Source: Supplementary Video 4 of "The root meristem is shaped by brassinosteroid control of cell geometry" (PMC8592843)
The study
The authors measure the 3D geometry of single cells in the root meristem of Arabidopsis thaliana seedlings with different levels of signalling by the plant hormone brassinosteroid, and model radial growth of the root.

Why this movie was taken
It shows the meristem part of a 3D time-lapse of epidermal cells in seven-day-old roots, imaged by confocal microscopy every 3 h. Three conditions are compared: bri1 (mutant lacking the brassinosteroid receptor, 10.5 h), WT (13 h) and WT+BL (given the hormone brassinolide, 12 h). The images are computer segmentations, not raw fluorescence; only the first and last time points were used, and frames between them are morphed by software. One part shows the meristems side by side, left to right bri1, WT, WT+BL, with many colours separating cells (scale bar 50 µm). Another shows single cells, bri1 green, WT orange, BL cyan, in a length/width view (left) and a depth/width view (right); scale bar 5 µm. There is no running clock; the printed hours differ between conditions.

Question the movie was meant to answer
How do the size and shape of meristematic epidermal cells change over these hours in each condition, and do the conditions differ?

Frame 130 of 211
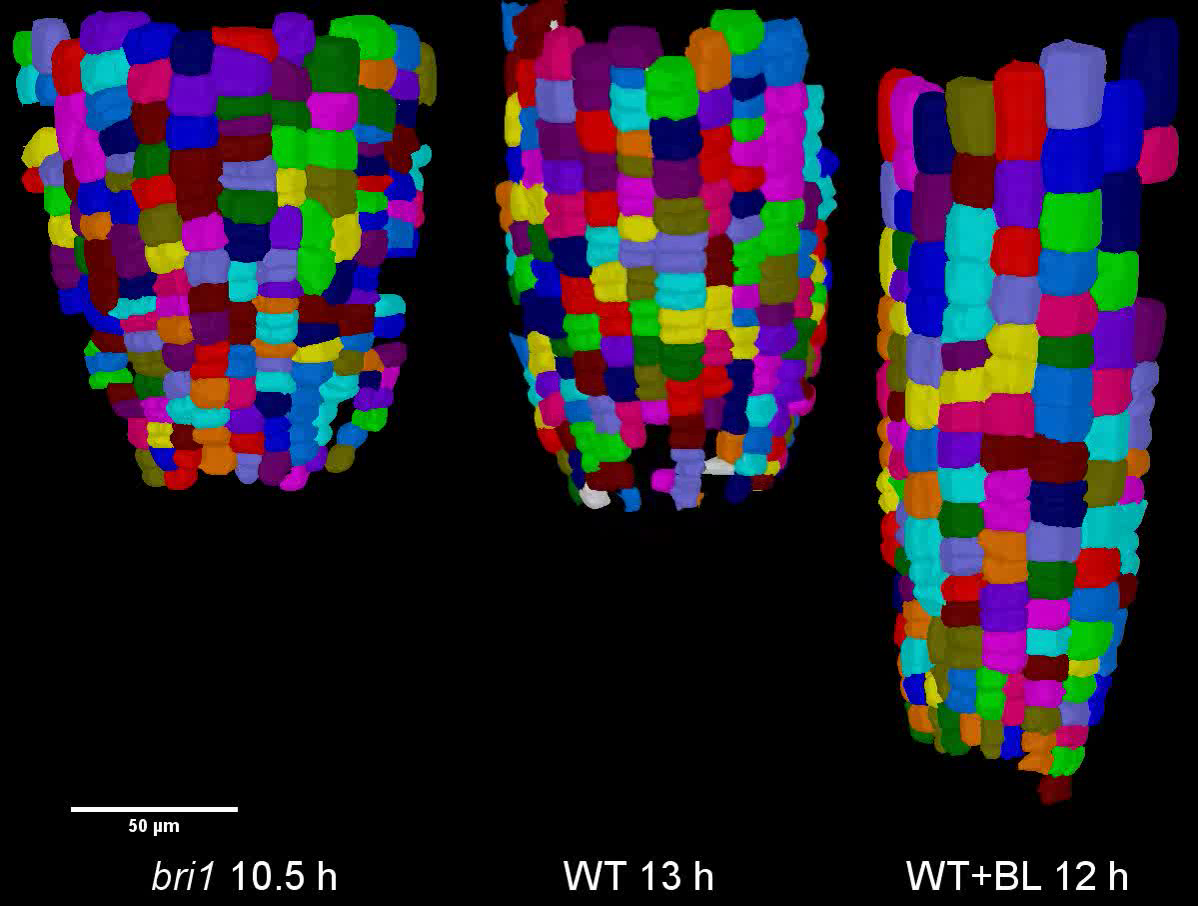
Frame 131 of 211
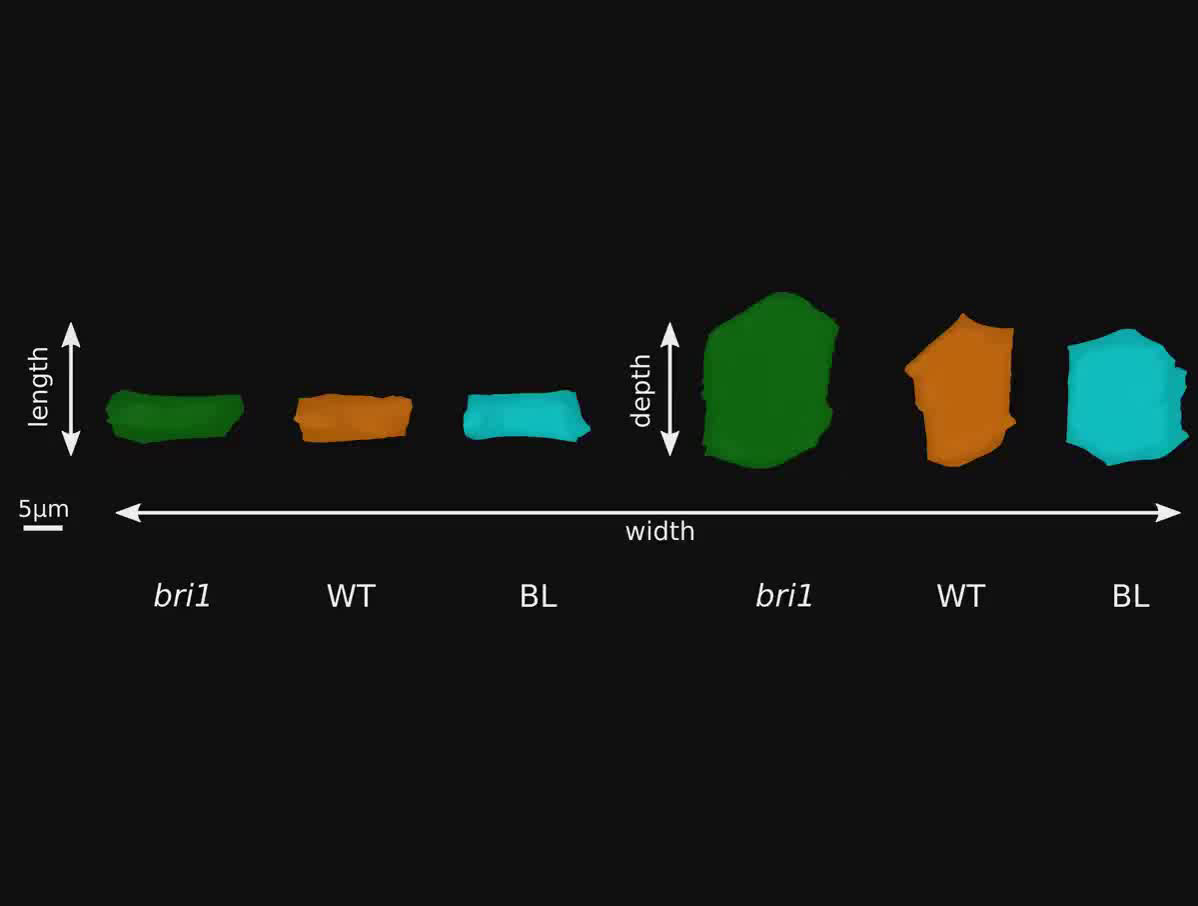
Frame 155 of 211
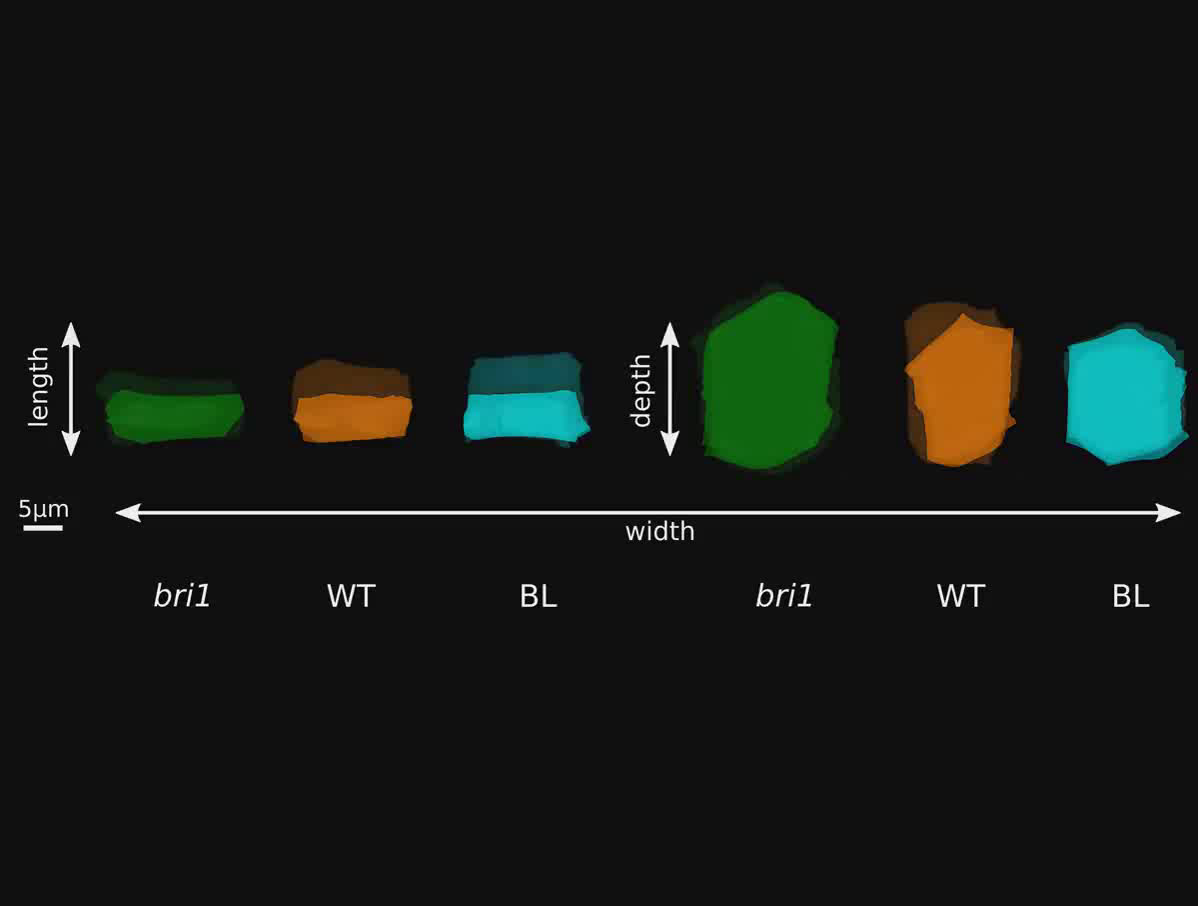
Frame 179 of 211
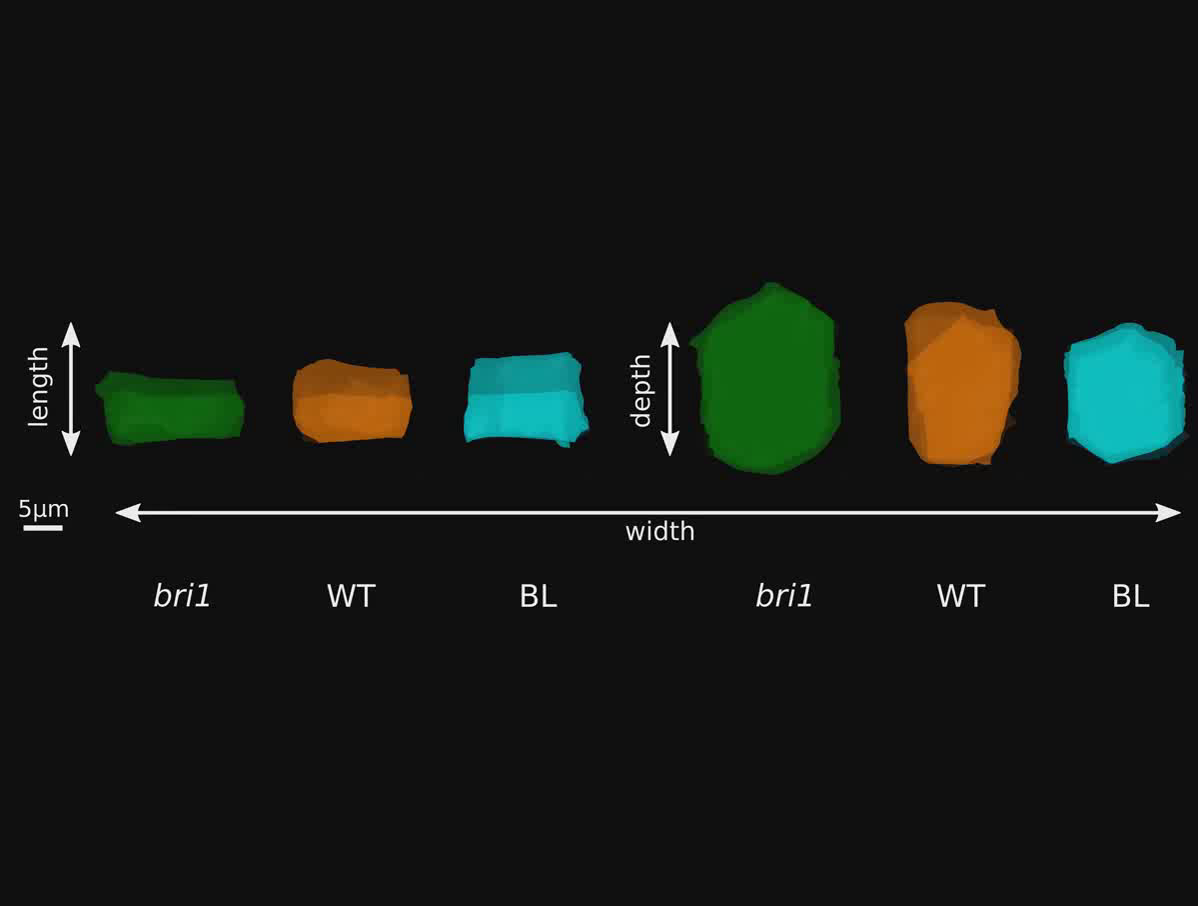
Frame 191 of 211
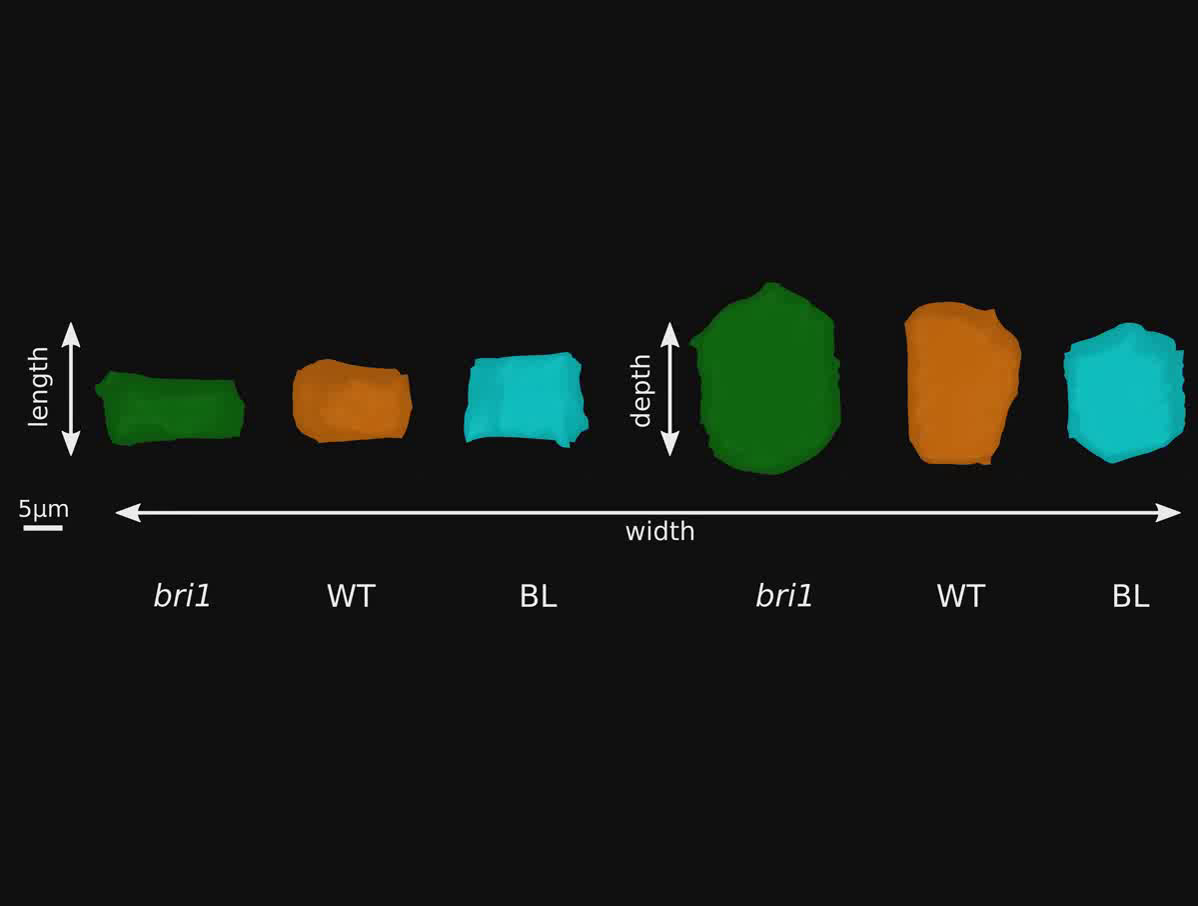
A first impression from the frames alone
Similar final cell volume reached through very different shapes: brassinosteroid level may set proportions, not size. Seen: the final bri1 cell is a wide, deep, shallow plate (about 8 x 19 x 25 µm). WT is about 9-10 x 15-16 x 21 µm, and the treated cell is block-like (about 10 x 16 x 18-19 µm). Estimated volumes with rounded corners all fall near 2,500-3,000 µm³, although base area and length differ clearly. Inference: volume may be buffered, for example by cell-cycle size control or turgor and water uptake, while hormone signalling redistributes the same volume between axis and radius. If general, 'small' or 'large' cells seen in surface views of brassinosteroid mutants would mislead. With one cell per condition, chosen by the authors and recorded over unequal hours, the match could be selection.

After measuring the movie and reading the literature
Hormone changes root cell shape more than volume
Three example root cells with low, normal or high growth-hormone signalling end with similar volumes but different shapes, much as the source paper reports from thousands of cells, although these three cells started at different volumes and were followed for different times.

Three limits come first. The movie holds one chosen cell per condition at two time points. Comparison at equal times weakens the match. No experiment here tests why volume might be held steady.

Brassinosteroid makes root cells longer; without its receptor they stay short and broad. I outlined the three example cells in both views, scaled to the printed bar. In 3 of 3 the first reader's final sizes hold: a bri1 plate 7.8 µm long, 19.6 wide and 24.9 deep; WT 9.5 x 15.5 x 21.0; a BL block 10.8 x 16.2 x 18.4. Volumes are about 2,900, 2,600 and 2,550 µm³. They differ by 5-14%, against 1.4-fold in length and threefold in anisotropy.

The starting cells were not matched. The bri1 cell was 1.4-1.5 times the WT volume, though lengths were nearly equal. Interpolated to 10.5 h, the final spread is 1.16-1.30. Intermediate frames are a cross-fade. These cells alone therefore cannot show volume control.

The source paper reports the general claim. Its abstract calls volume invariant to the hormone, and Fig. 3b prints these same cells. The position-matched, many-root, many-tissue test the first reader asked for is Fig. 2 and Extended Data Fig. 2. There, volume is significant in 3 of 15 comparisons, all cortex, and length in 13 of 15; hormone explains under 1% of volume variance in 5 of 5 tissues, and roughly 10-30% for length.

Several measurements go against a strict reading. Volume growth rates differ in 6 of 6 epidermal comparisons, from one root per condition. Cortex volume differs in 3 of 3. Hormone also explains little of width and depth. In epidermis, the cell type shown, WT and bri1 do not differ significantly in length (0 of 2) or anisotropy, so the striking bri1 plate is not a typical contrast. The example cells' final volumes exceed the plotted epidermal contours, which end near 2,000 µm³; silhouettes lean high, which may contribute. Lack of significance with 3-4 roots is not proof of equality.

What is seen: similar final volume, different shape, in three cells. What is published: length responds more than volume in the five root cell types sampled. What is untested: buffering by cell cycle, turgor or water uptake. A threshold volume is the authors' own proposal, and size homeostasis is described in the shoot meristem (PMC5414177). The only remainder is convergence from unequal starts, partial and resting on three selected cells. As a new finding this scores low.

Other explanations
1. Selection with unequal hours. For: one author-chosen cell per condition; equal-time spread 1.16-1.30; all three gain about 92-104 µm³/h, although the published rates separate by condition; the bri1 cell widens about 0.18 µm/h where the published bri1 line is near zero; final volumes exceed the epidermal density contours, which end near 2,000 µm³. Against: population figures agree in direction. About 75% as a contributor, 10% as the whole story.
2. Active volume control (cells sense a threshold volume). For: proposed by the authors. Against: volume growth rates differ in 6 of 6 comparisons; untested. About 25%.
3. Passive compensation: similar water uptake, wall properties only direct it. For: BL changes volume rate only slightly compared with length. Against: the same 6 of 6 differences; untested. About 35%.
4. Low power or strong dependence on position. For: 3-4 roots per condition; cortex significant in 3 of 3; bri1 and BL epidermal contours reach larger volumes than WT. Against: fitted epidermal volume lines nearly coincide. About 35% as a contributor.
5. Scale or rendering artefact. Against: widths of each cell agree between views within about 6%. About 5%.

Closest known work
PMC8592843 (opened; the source): same claim and same example cells, with population data. What is left as new: only the measured start-volume mismatch of three cells.
PMC5394764 (opened at keyword passages): bri1 brl1 brl3; abstract attributes the small meristem to reduced elongation with extra radial formative divisions; no 3D cell volume found in the passages.
PMC5414177 (opened at keyword passages): size-dependent cell cycle gives size homeostasis in the shoot meristem; other organ, surface area as proxy for volume; brassinosteroid not seen in the passages.
PMC3471073 (opened at keyword passages): JAGGED alters growth anisotropy and coupling of volume to DNA synthesis; other organ and regulator.

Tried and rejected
Intermediate frames as a time course: rejected, cross-fade. Face sizes in the side-by-side meristems: first script failed; the second found 43-61 central patches per root but merged same-coloured neighbours, lost many cells and has no depth, so it neither supports nor refutes the claim; medians 75-110 µm above the tip end at the last frame were 114 (bri1, N=11), 99 (WT, N=11) and 127 (BL, N=8) µm² with wide overlap. Supplementary Videos 3 and 6: no volume information. Scale mismatch between views: rejected.

